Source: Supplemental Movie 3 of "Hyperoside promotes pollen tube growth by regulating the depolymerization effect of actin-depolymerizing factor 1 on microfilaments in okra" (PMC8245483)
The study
The authors ask how hyperoside, a flavonoid that accumulates in okra flowers, affects pollen and actin microfilaments. They use Nicotiana benthamiana leaf cells as a test system, alongside okra flowers, pollen and purified proteins.

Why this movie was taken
It is the hyperoside condition of a three-movie set; the other two show untreated leaves and leaves given buffer only. The leaf cells transiently express Lifeact fused to GFP (green), which labels filamentous actin. The leaf was treated with 0.1 mM hyperoside; the results say it was sprayed, while the methods describe soaking cut leaf pieces for 5 min before imaging. Laser confocal microscopy, one panel, 57 frames; the caption gives 10 min in total, which would be roughly 11 s per frame if evenly spaced. No clock is printed, and the delay between treatment and the first frame is not clear. Scale bar 50 µm.

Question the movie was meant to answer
How do the actin microfilaments in these leaf cells look and behave over about 10 min of hyperoside treatment?

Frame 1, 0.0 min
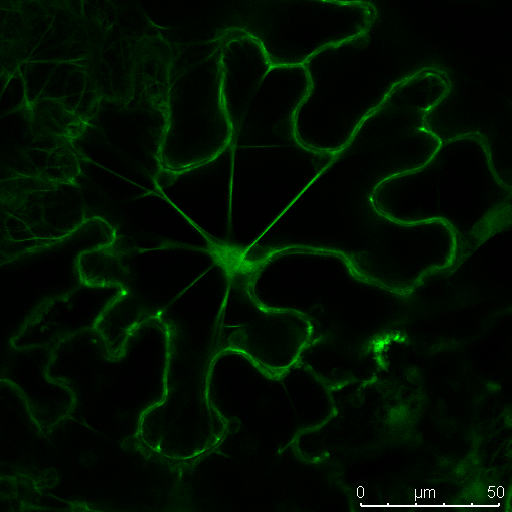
This is a leaf epidermal pavement cell, whose lobes interlock with its neighbours and whose large vacuole presses the cytoplasm into a thin layer against the wall. Lifeact-GFP marks filamentous actin, though the small probe also diffuses freely and binds monomers, so hazy signal is not necessarily filaments. In plant cells generally, myosins haul organelles along actin bundles, driving cytoplasmic streaming, while finer cortical filaments grow, sever and rebundle within seconds to minutes. Actin-based strands crossing the vacuole also help position the nucleus.

That architecture is intact here. Straight, taut strands radiate from a cytoplasmic pocket with diffuse signal, probably around the nucleus, to the cell edge, and several carry sharp actin cables. Along many lobes the actin runs as paired lines, probably the cortical layers of two adjoining cells on either side of an unlabelled wall. To one side, the focal plane grazes the cortex and reveals a mesh of fine filaments and bundles. A neighbouring cell instead holds bright, clumped material and hazy signal, possibly from damage or an unhealthy cell.

Hyperoside is already present, so this is not an untreated baseline. The test is whether filaments keep remodelling, bundle, or fragment and dissolve into haze over the next 10 minutes.

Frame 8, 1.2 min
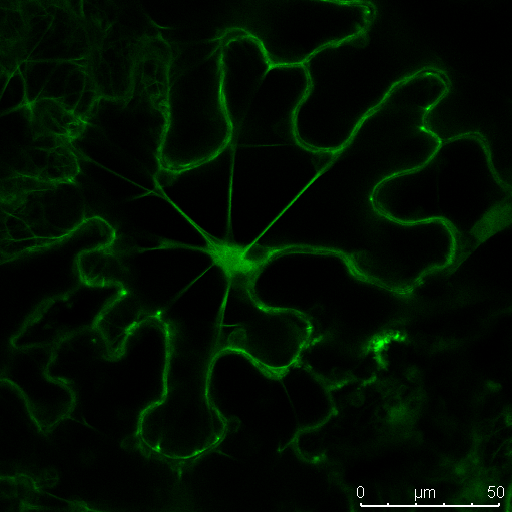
The cell is holding its actin scaffold in place, with the main transvacuolar strands still joined to the same points and the central pocket hardly shifted, so the cables are probably still intact and bearing tension. The strands do not all keep their brightness, however. Lifeact signal rises by more than half along the broad strand that carries a small cytoplasmic swelling, while the thinnest strand from the pocket dims by about a third. Opposite changes in separate strands fit a small shift of the optical section better than a general gain or loss of filaments.

In the strand that began as two closely splayed lines, the gap between them fills and one line becomes a shoulder on the other. They may have zippered together or one may have been lost, but the same focal shift could merge them.

In the cortical mesh, the main bundles and their convergence points persist while some fine lines change. In Arabidopsis epidermis most single cortical filaments last under 30 s and bundles turn over more slowly (PMC3426786), so lines that persist for a minute are probably bundles. No cable has broken into pieces and haze has not spread through the main cell. Streaming cannot be judged without organelles to follow.

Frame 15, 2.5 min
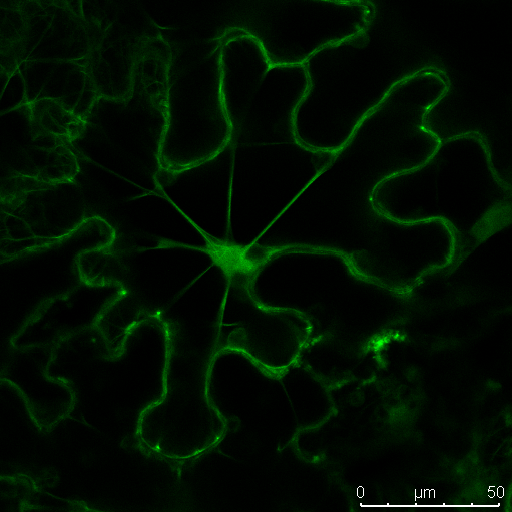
The cell keeps its strands on the same paths for another 1.3 minutes, but several are leaving view while one comes into it. The long straight strand loses about 15% of its peak signal, and the thread linking two lobes and the strand reaching the cortical mesh dim further. The swelling-bearing strand brightens again. Lifeact in the central pocket stays level, so bleaching cannot explain the losses, and a slow move of the optical section through the cell is the likeliest cause. The formerly splayed strand now reads as one line, with only a faint shoulder beside it, but zippering, loss and focus all remain possible.

In the cortical mesh, fine lines and a few bundle segments shift or change in brightness around persistent junctions.

The strands do not slide, branch or merge. That stillness need not be an effect of hyperoside, because untreated and buffer-treated leaves filmed the same way hold their strands at least as still over similar intervals. Strong marker expression or handling could quieten all three; in tobacco pollen tubes, high Lifeact levels alter actin organisation (PMC5540898). Rapid depolymerisation looks unlikely, since cables remain continuous without a rise in haze.

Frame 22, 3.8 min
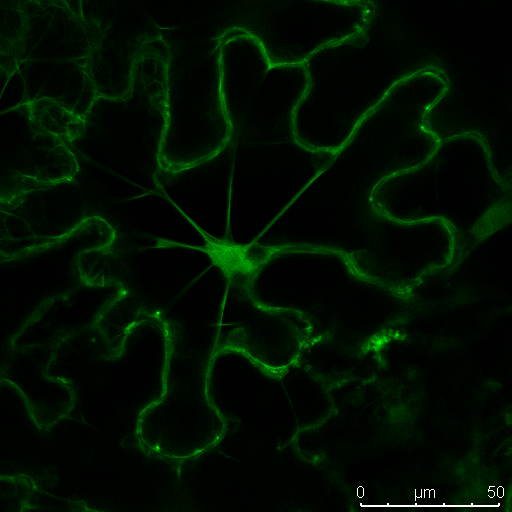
The cell's strands keep their courses, but the section through them is changing and the cortical mesh starts to give way to cell edges. The long straight strand loses about 30% of its peak signal and broadens as it dims, while the swelling-bearing strand gains about 40% and narrows. Strands that blur as they fade, beside one that sharpens as it brightens, are what a moving focal plane would give. Bleaching is a poor explanation, because the pocket keeps its signal.

Where the strand toward the cortical mesh forks, a short side branch that looked frayed becomes one thinner, sharper thread, and its bright stretch moves about 1 µm outward from the fork. Filaments may be zippering there, but a tilted thread passing through the section would also light up progressively farther out. The spur beside the formerly splayed strand lengthens in the same way.

In the mesh, the curved outlines of lobe edges emerge among the fine filaments, so the section is moving off the outer cortex and into the cell layer. Hyperoside has not visibly dismantled the cables, and diffuse signal in the vacuole has not risen, but turnover of fine filaments cannot be read through this shift.

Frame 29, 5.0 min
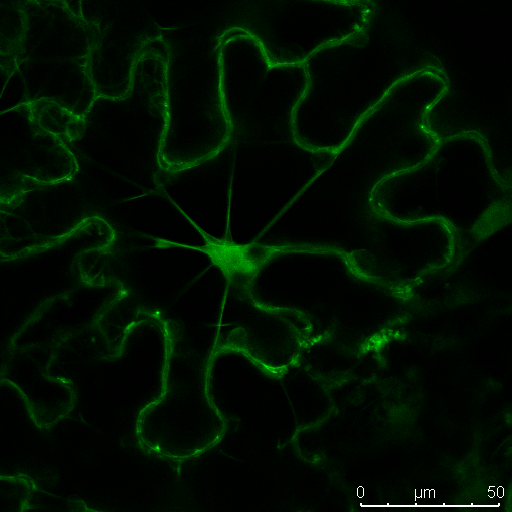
The cell still sends its strands along the same paths, but the cortical mesh is being replaced in view by the smooth edges of interlocking lobes. Fine filaments disappear together while continuous curved borders sharpen where they were. Severing or bundling of filaments would not by itself bring a lobe edge into view, so the optical section has probably moved from the outer cortex down to the side walls. The lost mesh is therefore not good evidence of actin loss.

The strands agree. The long straight one loses over a third of its remaining peak signal and the thinnest one about a third, both broadening as they fade. The swelling-bearing strand brightens by a quarter, and a sharper line now runs along it past the swelling. The side thread's bright stretch has moved another 2 µm or so from its fork, so that line and thread may both be tilted cables entering the section rather than filaments bundling.

Halfway through the movie, hyperoside has broken no cable visibly and has not raised diffuse signal in the vacuole. Some true loss of filaments could be hidden beneath the focal change.

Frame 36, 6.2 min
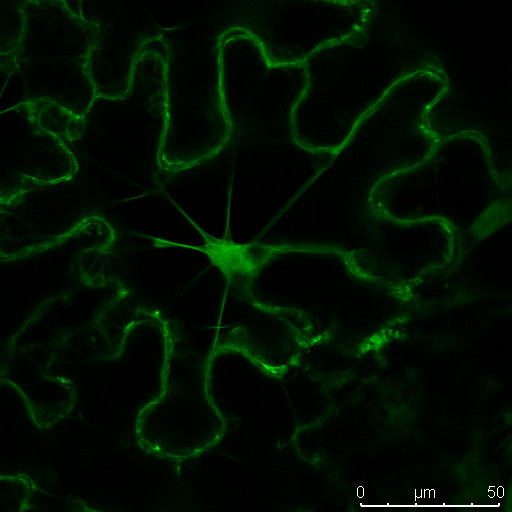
The cell's central pocket holds its position and no cable visibly breaks or detaches, but most strands keep fading in place. The long straight strand loses nearly another third of its peak signal, the strand toward the lobe link about a fifth and the thinnest strand over a third, while the swelling-bearing strand still brightens.

The thick band leaving the pocket behaves differently: it keeps its signal. It curves smoothly round the tip of an indenting neighbour lobe, so it is probably the cell's own edge with cortical actin along the wall rather than a strand across the vacuole. The pocket, probably holding the nucleus, thus seems to sit against this edge.

A dark round gap beside the pocket, perhaps an organelle or a bit of vacuole that excludes the probe, becomes less distinct, while rounded outlines at the bend of the thick edge and on a distant cell edge grow clearer. Outlines and strands this far apart changing together point to continued movement of the optical section.

Diffuse signal in the vacuole does not rise and the pocket dims only slightly, so these frames give no sign of wholesale depolymerisation. Slow loss from individual strands remains possible but unproven.

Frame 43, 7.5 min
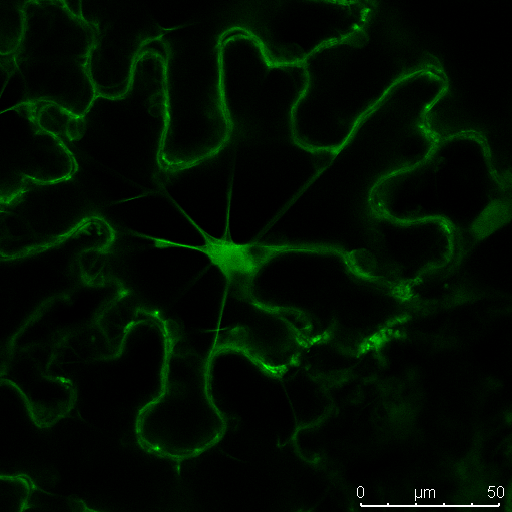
The cell has lost sight of part of its scaffold: the thinnest strand is now almost invisible, the far strand toward the former mesh nearly so, and the long straight one is a faint, broad band. The strand bearing the swelling remains bright and sharp, and the thick cell edge persists. The pocket's steady signal argues against bleaching or general actin loss, so most of the missing strands have probably moved out of the section.

Two structures offer a limited clue about transport. The small cytoplasmic swelling flattens slightly but does not travel, and the rounded outline at the bend of the thick edge stays put. In onion epidermal cells, particles can stream at about 2.5 µm per second (PMC2504477), far enough to cross the view between a few frames, so bulk movement of these bodies is slow here, although small organelles would go unseen. Untreated and buffer-treated cells look equally still at this frame rate, so this does not point to hyperoside.

Fine lines along the thick edge look slightly sharper. Filaments may be bundling there, but a changing view of the cortex along the wall would look the same. Stable cables would not prove stable filaments, since single filaments can turn over inside a lasting bundle.

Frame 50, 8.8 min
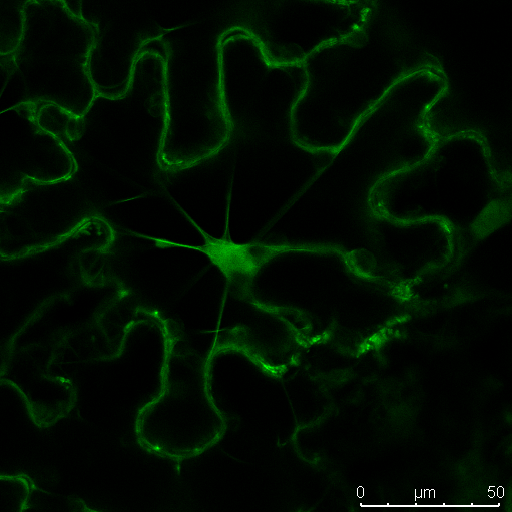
The cell's remaining strands keep their paths and the pocket stays put, but the fading continues more slowly. The long straight strand loses about a quarter of what is left and the strands beside it about 15 to 20%, while the swelling-bearing strand holds its signal and its line extends farther toward the cell edge. The swelling and the rounded outline at the bend of the thick cell edge also stay where they were, extending the evidence that these bodies move little.

Hazy signal in the neighbouring cell dims by about a tenth. Depolymerisation should move probe from filaments into the diffuse pool, yet the pocket changes by only a few percent and the vacuole not at all. Loss in some structures beside constancy in others fits slow movement of the optical section better than actin loss, and also better than bleaching, which should dim everything.

The dark gap beside the pocket is still discernible, so its earlier fading was not a steady disappearance and says little about bundling.

Nearly nine minutes in, the cell edges and one strand still carry clear filamentous actin under hyperoside. The faded strands cannot be called intact or dismantled from this section alone.

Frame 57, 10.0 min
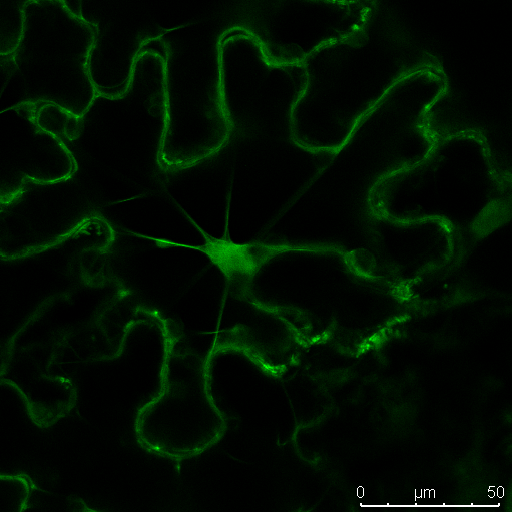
The cell ends the movie with its pocket against the same edge and its lobes unchanged, but with a much altered view of its strands. The long straight strand is down to about a tenth of its starting peak signal, the thinnest strand, the lobe link and the far strand are barely detectable, and the swelling-bearing strand is over four times brighter than at first. Over these last 1.2 minutes, that strand's outer part still brightens toward the cell edge, while bright material in the clumped neighbour is almost unchanged. The short thread crossing the formerly splayed strand reaches a little farther out, which could be remodelling or a tilted thread passing through focus. The swelling and the rounded outline still do not travel.

Across 10 minutes under hyperoside, the vacuole's diffuse signal does not rise and cortical actin along the edges stays filamentous. Strand fading is the largest change. Untreated and buffer-treated cells do not show it, but their optical sections also stay steady, whereas here mesh gave way to lobe edges. Focal movement therefore explains most of the fading, and actin loss beneath it cannot be excluded. An effect could also have begun before the first frame.

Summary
Leaf epidermal cells carry cytoplasm through thin actin-based strands across the vacuole and along a cortical layer against the wall. At 0.0 min, strands with sharp Lifeact-labelled cables radiate from a cytoplasmic pocket, probably around the nucleus and lying against an indenting neighbour lobe, and fine cortical filaments form a mesh to one side. The pocket stays put and visible strands keep their paths.

The view of the strands changes steadily. Two splayed lines beside the pocket become one by 2.5 min. The long straight strand falls to about a third of its peak signal by 5.0 min and a tenth by 10.0 min, broadening as it fades, and the thinnest strand is almost invisible by 7.5 min. The strand bearing a swelling does the reverse, brightening over fourfold and narrowing. The cortical mesh thins by 5.0 min and largely gives way to clean paired cell borders by 7.5 min. A tilted optical section moving through the tissue probably explains most of this. Bleaching does not, because the pocket keeps its signal.

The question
The movie answers this partly. Under hyperoside, actin along the cell edges and in one strand remains clearly filamentous for 10 min, no cable visibly breaks, and diffuse signal does not rise in the vacuole, so wholesale depolymerisation is unlikely. Most other strands and the fine mesh fade, but the focal shift prevents reading this as filament loss, bundling or stabilisation. The small threads that seem to lengthen are equally weak evidence of remodelling, since their bright stretch moves outward as a tilted thread's would.

The untreated and buffer movies, one field each, are just as free of travelling swellings and keep most of their actin lines in place for 10 min (about 86% and 79% of line area, against 41% here). Stillness is therefore not specific to hyperoside. The fading is specific to this movie, but so is the change of optical section. Deciding whether hyperoside removes, stabilises or spares filaments needs focus-locked z-stacks, pre-treatment frames and replicate cells.

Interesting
1. Beaded signal strengthens along the uppermost cell border and beside the clumped material from 2.5 to 5.0 min onward. It could be local actin fragmentation or aggregation, stress, or cortex grazed by the section. The buffer leaf has similar clumped, beaded borders from its first frame, so hyperoside is not needed for them. Confidence in any cause is low. Z-stacks with a viability dye and a second actin marker would test it.

2. Rounded outlines, mostly 6 to 10 µm across, sit against cell edges, and the one at the bend of the thick edge clears by 5.0 min and stays put. They may be plastids in thin cytoplasm, or vacuolar bulbs, which are 1 to 10 µm membrane spheres inside plant vacuoles (PMC4411111). Confidence is moderate that they are real bodies, low about which and about actin anchoring. Chlorophyll autofluorescence, a tonoplast marker and latrunculin B would separate these.

3. The swelling flattens without travelling while the cable beside it sharpens and extends (2.5 to 10.0 min). Cytoplasm may be draining as filaments bundle. Confidence is low, since the focal shift could produce all of it. Fast z-stacks with free cytosolic and organelle markers would tell.

